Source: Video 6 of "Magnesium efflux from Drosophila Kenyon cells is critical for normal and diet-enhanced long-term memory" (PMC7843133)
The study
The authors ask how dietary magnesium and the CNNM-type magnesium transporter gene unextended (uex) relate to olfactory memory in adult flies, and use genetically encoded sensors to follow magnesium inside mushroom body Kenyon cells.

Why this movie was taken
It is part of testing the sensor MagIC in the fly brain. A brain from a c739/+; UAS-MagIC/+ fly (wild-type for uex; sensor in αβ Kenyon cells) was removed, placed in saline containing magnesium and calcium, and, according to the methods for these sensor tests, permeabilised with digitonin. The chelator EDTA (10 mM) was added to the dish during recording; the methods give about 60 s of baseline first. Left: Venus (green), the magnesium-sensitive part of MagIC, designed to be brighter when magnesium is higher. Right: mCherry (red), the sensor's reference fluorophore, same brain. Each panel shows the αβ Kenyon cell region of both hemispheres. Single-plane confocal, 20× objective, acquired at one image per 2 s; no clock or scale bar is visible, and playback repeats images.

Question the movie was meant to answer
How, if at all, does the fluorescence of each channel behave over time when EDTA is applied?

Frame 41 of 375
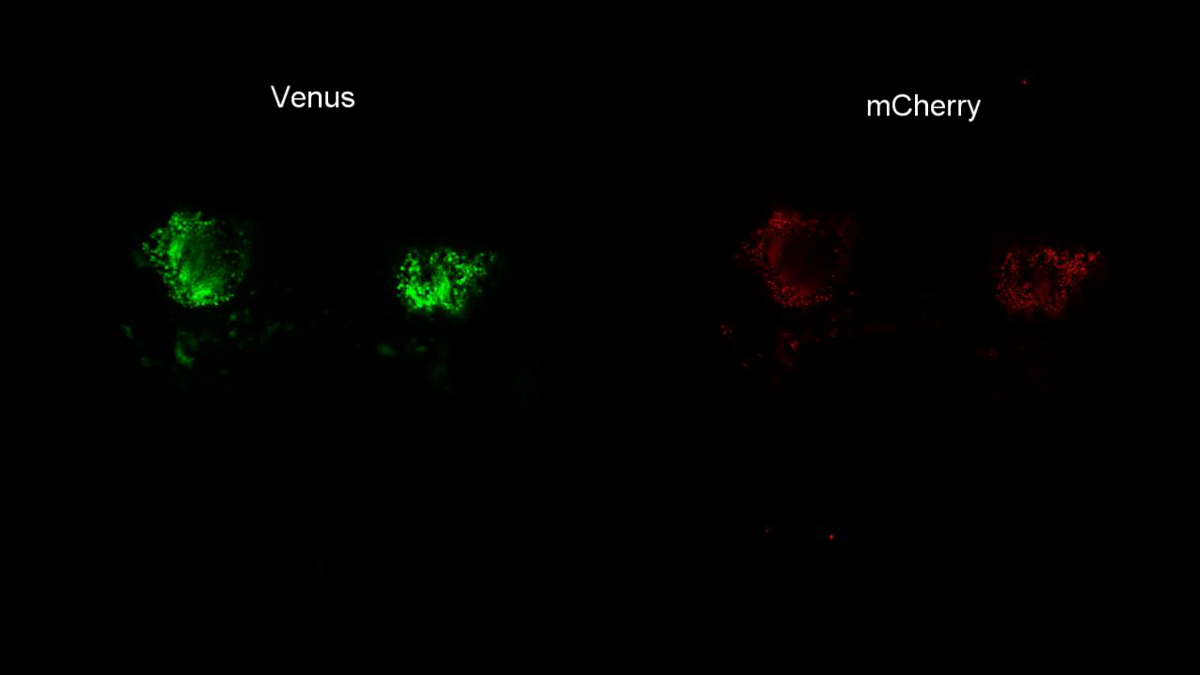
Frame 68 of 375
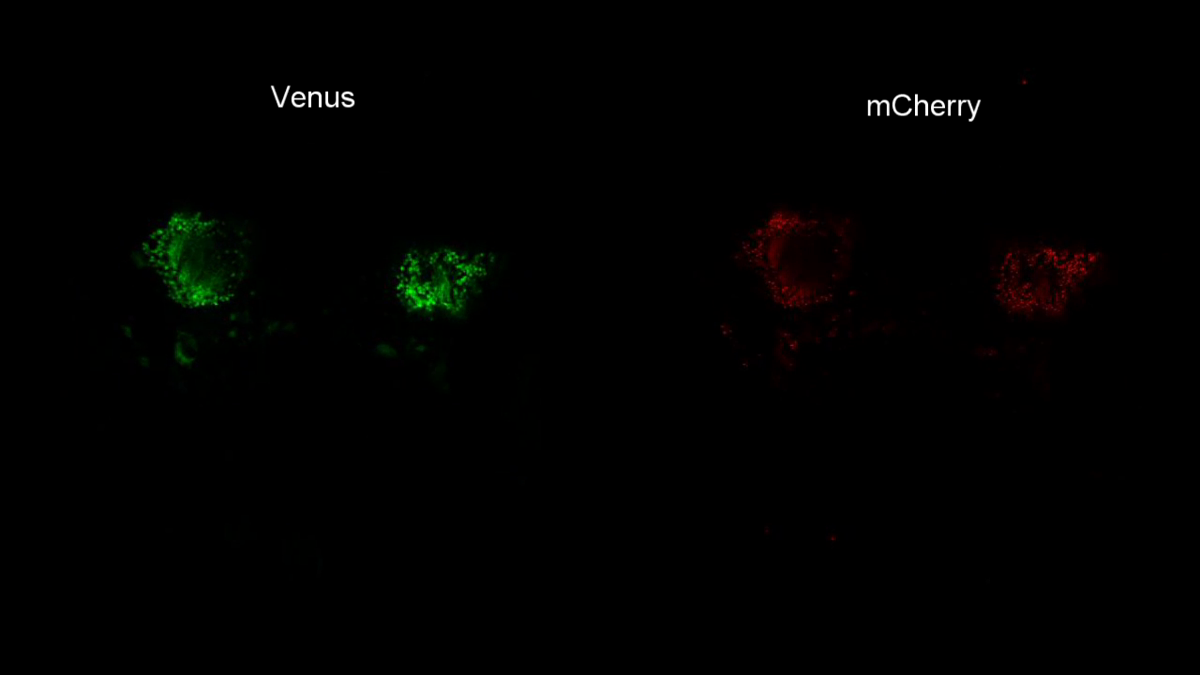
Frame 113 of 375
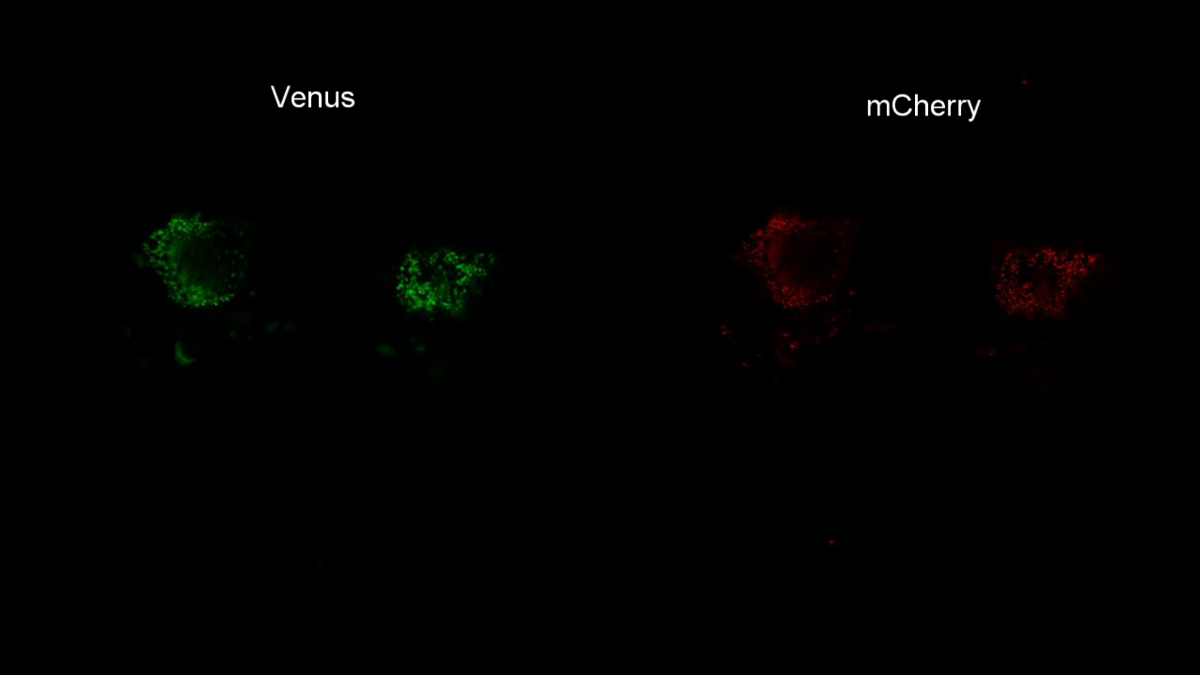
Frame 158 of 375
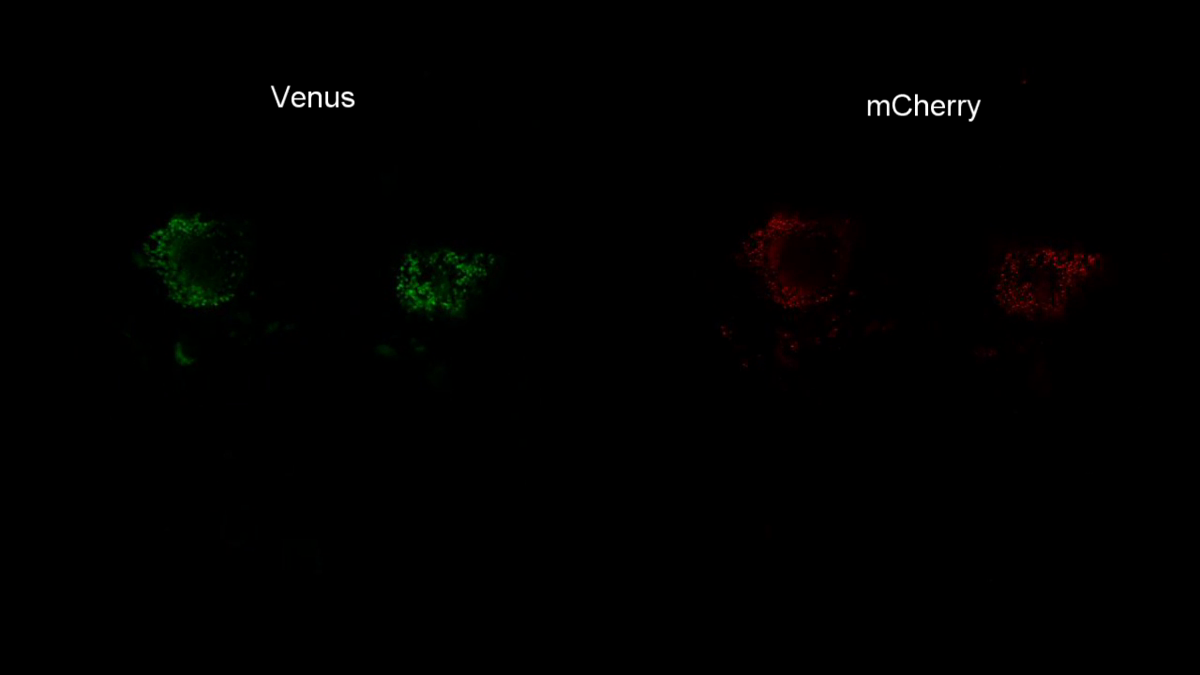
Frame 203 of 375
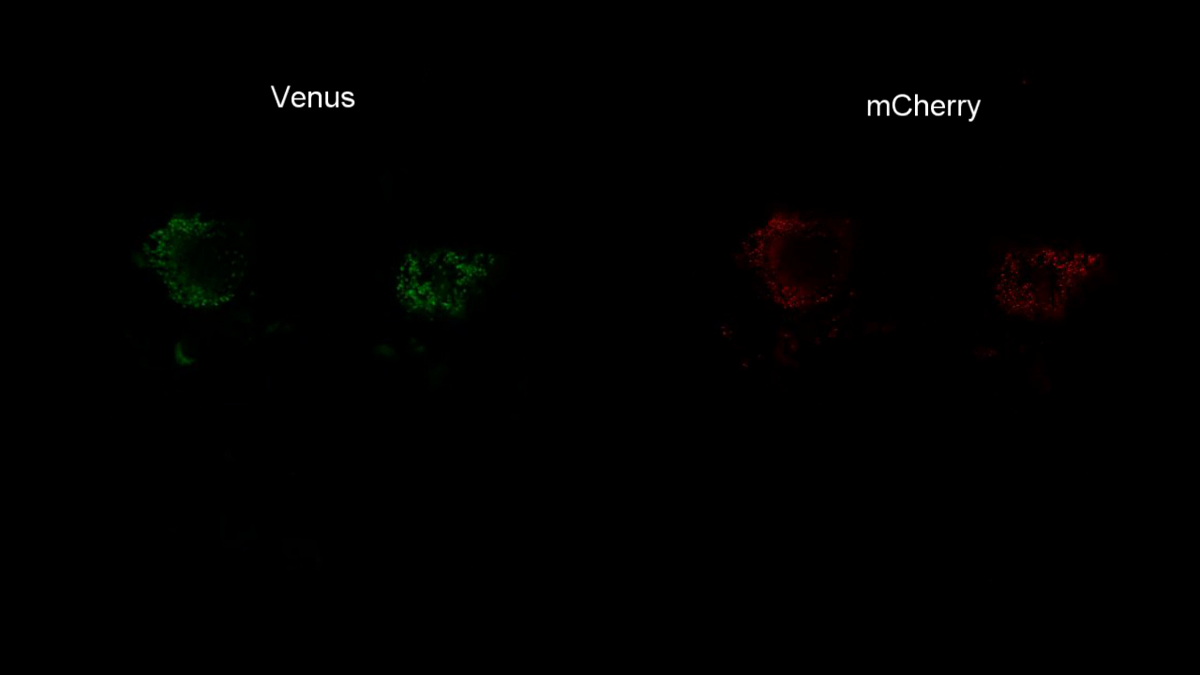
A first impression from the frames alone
The Venus fall is very large, about eightfold to tenfold, and may exceed what magnesium unbinding alone can produce. Measured in earlier notes: Venus ends at 10 to 13% of its start, and the Venus-to-mCherry ratio at about a fifth to a quarter, whereas added magnesium raised Venus by only about 50 to 70% in the companion movie. Established: a single-fluorophore sensor has a finite bound-to-free brightness range, Venus variants are quenched by acid, and EDTA binding calcium or magnesium can release protons in weakly buffered saline. Inference: if the total change exceeds the purified sensor's range, acidification, bleaching or sensor loss must be contributing. A baseline sensor already near saturation would instead explain a small rise with magnesium and a large fall with EDTA.

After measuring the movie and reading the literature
EDTA dimming is real; its causes are unseparated
In one fly brain the green magnesium sensor dims about ninefold after EDTA, but about a twofold factor of that is shared with the red reference, and how much of the remaining fourfold change is magnesium loss rather than slow drift or acidity cannot be told from this movie.

The tests that would settle cause (dish pH, magnesium-loaded EDTA, a metal-blind fusion, a vehicle movie, the purified sensor's range) could not be run. What follows is one brain, two hemispheres.

MagIC should dim when magnesium leaves it, with mCherry as a steady reference. The fall is real: in 2 of 2 hemispheres Venus ends at 11-13% of baseline, mCherry at 49-50%, and the ratio at 22-26%. Clipping, lateral drift and display offset do not produce it.

The contrast with added magnesium is weaker than stated. With the display background removed, Video 5 Venus rises about twofold and its ratio 2.25-fold. A sensor nearly half full in 4 mM magnesium, using a relative's affinity, could fall to 0.23 and rise to about 1.9. That needs a range near ninefold, and it underpredicts the 2.8 plotted for 40 mM. The true range was not found, so size alone does not exclude unbinding.

Other evidence suggests more than unbinding. A twofold factor is shared with mCherry. The ratio never levels off, although 10 mM EDTA exceeds all magnesium and calcium in the saline. The paper's Fig 8B shows ratios declining to 0.71-0.79 in three EGTA traces and about 0.5-0.7 in three calcium traces by 300 s. Dividing by EGTA leaves a 1.7-1.9-fold EDTA-specific fall at 300 s. Later it could be 1.3-1.9-fold if EGTA kept falling or about threefold if it flattened, as the 5 and 10 mM traces seem to. Against drift, this brain was steady before EDTA. Different brains are compared, timing is inferred, and EGTA also removes calcium.

The fall is uneven in 2 of 2 hemispheres. In the centre, Venus drops to 4-5% and mCherry to 26-29%; in the rim, to 16-18% and 56-62%. Centre mCherry was flat and then fell after EDTA, which steady bleaching does not explain. Sensor loss, a focus change, or Venus spill into red could; spill estimates in this movie and Video 5 are positive. I chose the regions after seeing the map.

Acid quenching has no direct evidence for or against here. MagFRET's metal-blind control did not respond to EDTA in better-buffered HEK cells.

The paper already reports the strong Venus and weak mCherry decrease and plots the ratio. Its qualitative conclusion stands: EDTA exceeds EGTA, and magnesium goes the other way. The final tenfold dimming should not be read as a magnesium amplitude.

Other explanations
1. Ion unbinding alone accounts for the ratio change (about 30%). With the affinity of a related sensor, LOTUS-W (Kd 4.7 mM, Hill 1.6), 4 mM Mg gives 44% occupancy; a floor of 0.23 then predicts 1.88 at 24 mM Mg, against 1.8 (Fig 8B) to 2.25. So the small rise and large fall do not conflict. Needs an 8.7-fold range. Against: no plateau, and the same model caps 40 mM Mg at 1.95 while Fig 8B plots about 2.8. For: centre and rim converge toward similar ratios. It does not explain the mCherry loss.
2. Acid quenching as a major part (about 15%). EDTA releases protons; saline has 5 mM N-Tris and 26 mM bicarbonate. Untested. EGTA also releases protons with calcium yet acts little, weak evidence against. The MagFRET metal-blind control did not respond to EDTA, but in 20 mM Hepes and with Citrine.
3. Bleaching. The paper calls mCherry decay likely bleaching. Steady bleaching alone does not fit the centre, whose mCherry was flat in baseline (-0.02 to -0.03% per frame) and then fell quickly.
4. Sensor leaking from the centre, or swelling/refocus. Fits both colours falling; not separable; axial focus not measured.
5. Venus spill into red. Slope 0.09-0.13 here and Video 5 correlation r 0.85-0.91 favour some spill and so count against sensor loss; at slope 0.1 centre mCherry would fall to 0.45, not 0.27, and the overall ratio to 0.184, not 0.233. Smooth mCherry beside Venus waves in Fig 8D/E argues against strong spill.

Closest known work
Nearest: the source paper PMC7843133 (opened in parts), which reports the two-channel decrease and plots the ratio to 300 s. Left over here: the size to the end of the movie, the centre/rim difference in 1 brain, and comparison with the EGTA trace.
PMC3846734 MagFRET (passages opened): same binding-domain family, digitonin, EDTA lowers the ratio; differs in a 50% FRET range and a metal-blind control, which this study does not describe in the passages read; Citrine pKa 5.7 lowers its ratio at pH 6.
PMC7308811 LOTUS-W (opened): cpVenus with centrin 3, Mg Kd 4.7 mM, about 140% BRET ratio change, response said to be stable over pH; a different readout.
The MagIC paper (Koldenkova 2015) was not found in the open collection, so the would-refute test (purified range at fixed pH) is not done.

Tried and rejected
Rejected as causes of the size: saturation, lateral drift, hidden display offset. Rejected: the claim that a small Mg rise and large EDTA fall are incompatible. Rejected: 0.8 s per frame, which would put onset near 16 s. Withdrawn from my first draft: that the magnesium part is "nearer twofold" for the whole movie; that holds only at 300 s or under an extrapolation the flattening EGTA traces do not support. Spill test in Video 7: opposite signs in the two hemispheres, saturated, discarded. Spill test in Video 5: positive, confounded by movement. Purified range searched for and not found.

